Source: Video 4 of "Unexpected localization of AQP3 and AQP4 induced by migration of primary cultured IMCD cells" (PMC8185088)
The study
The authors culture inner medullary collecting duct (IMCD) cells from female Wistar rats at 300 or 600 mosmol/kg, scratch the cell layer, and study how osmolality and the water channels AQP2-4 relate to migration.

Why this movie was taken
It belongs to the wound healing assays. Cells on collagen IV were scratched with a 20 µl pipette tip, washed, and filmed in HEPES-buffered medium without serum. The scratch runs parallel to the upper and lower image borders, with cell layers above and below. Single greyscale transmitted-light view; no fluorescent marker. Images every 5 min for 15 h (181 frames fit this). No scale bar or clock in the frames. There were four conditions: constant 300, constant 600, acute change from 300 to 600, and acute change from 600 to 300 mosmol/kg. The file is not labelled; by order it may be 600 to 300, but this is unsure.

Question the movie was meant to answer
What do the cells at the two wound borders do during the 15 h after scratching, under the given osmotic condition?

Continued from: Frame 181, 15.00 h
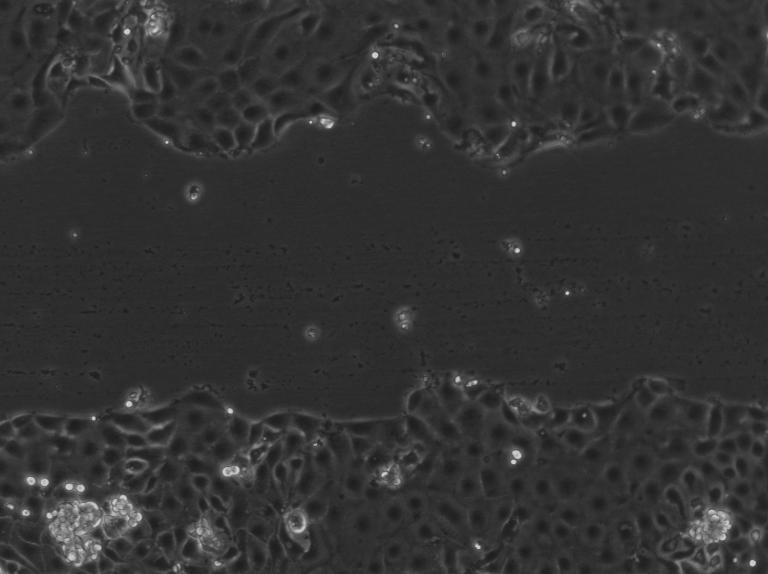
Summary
Kidney collecting duct cells form a cohesive epithelium that grips collagen IV and, once neighbours are lost, advances collectively into a wound. Edge cells push out thin margins, probably Rac- and Arp2/3-driven lamellipodia, while junctions keep followers attached. At 0 h both sheets were intact with no advance yet; by 0.67 h they were already moving. Closure was fastest in the first hours (about an eighth of the gap by 2.42 h, a quarter by 7.67 h), then slowed; by 15 h about a third had closed and roughly ten cell widths remained. In the lower sheet, front rows moved first and cells four rows back hardly moved, so the front band stretched by over a third until about 7.67 h; afterwards it slid as one. In the upper sheet the first two rows moved together throughout. The upper sheet became lobed, its central bay filling between about 4 and 8 h and then stalling. The lower sheet repeatedly filled concave stretches, one of them only after standing still until 9 h, but its smooth slope at 11.50 h became a steep step by 15 h. Attached rounded bodies in the gap never spread.

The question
The cells at both borders advance towards each other as continuous sheets, slow progressively and do not close the wound. The movie answers this part clearly: 0 and 2.42 h show early advance along most of both borders, 7.67 h shows uneven, lobed fronts, and 11.50 to 15 h show an upper sheet near standstill while the lower one keeps creeping, with local surges. No single cell is seen migrating out to fill the gap. The osmotic part is not answered. The condition is unlabelled, and three sister movies of the assay, whose conditions are also not marked, range from hardly any closure to about half. Cell outlines soften while the scratch marks stay sharp, so focus is an unlikely cause, but swelling and flattening remain, and outlines soften in sister movies too. The movie therefore answers the question partly, and says nothing about aquaporins.

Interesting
First, the two upper bays both lie in front of granular, remnant-laden patches (2.42 to 15 h). Damaged cells or debris there may block traction or hold the edge. Confidence is low to moderate, because the central bay partly filled and the lower leading group advanced with a granular cluster at its front. Dead-cell dyes, traction maps and debris removal would test this.

Second, advance slows long before the fronts meet, and in the lower sheet slowing coincides with the end of stretching at about 7.67 h. The sheet may use up its spreading capacity and then move only as fast as the cells behind allow. The slowing and the change in movement are measured, the cause is a guess. Nuclear tracking over a wider field, division blockers, added serum and traction maps would separate spreading, division and weakened motility.

Third, bright ring-like bodies sit in or on the lower sheet from about 6.5 h; one lasts to 15 h, another turns granular by about 13 h. They could be vacuoles, engulfed dying neighbours or cells lying on top. Confidence is low. Membrane and lysosome markers with confocal sections, plus phagocytosis inhibitors, would distinguish them.

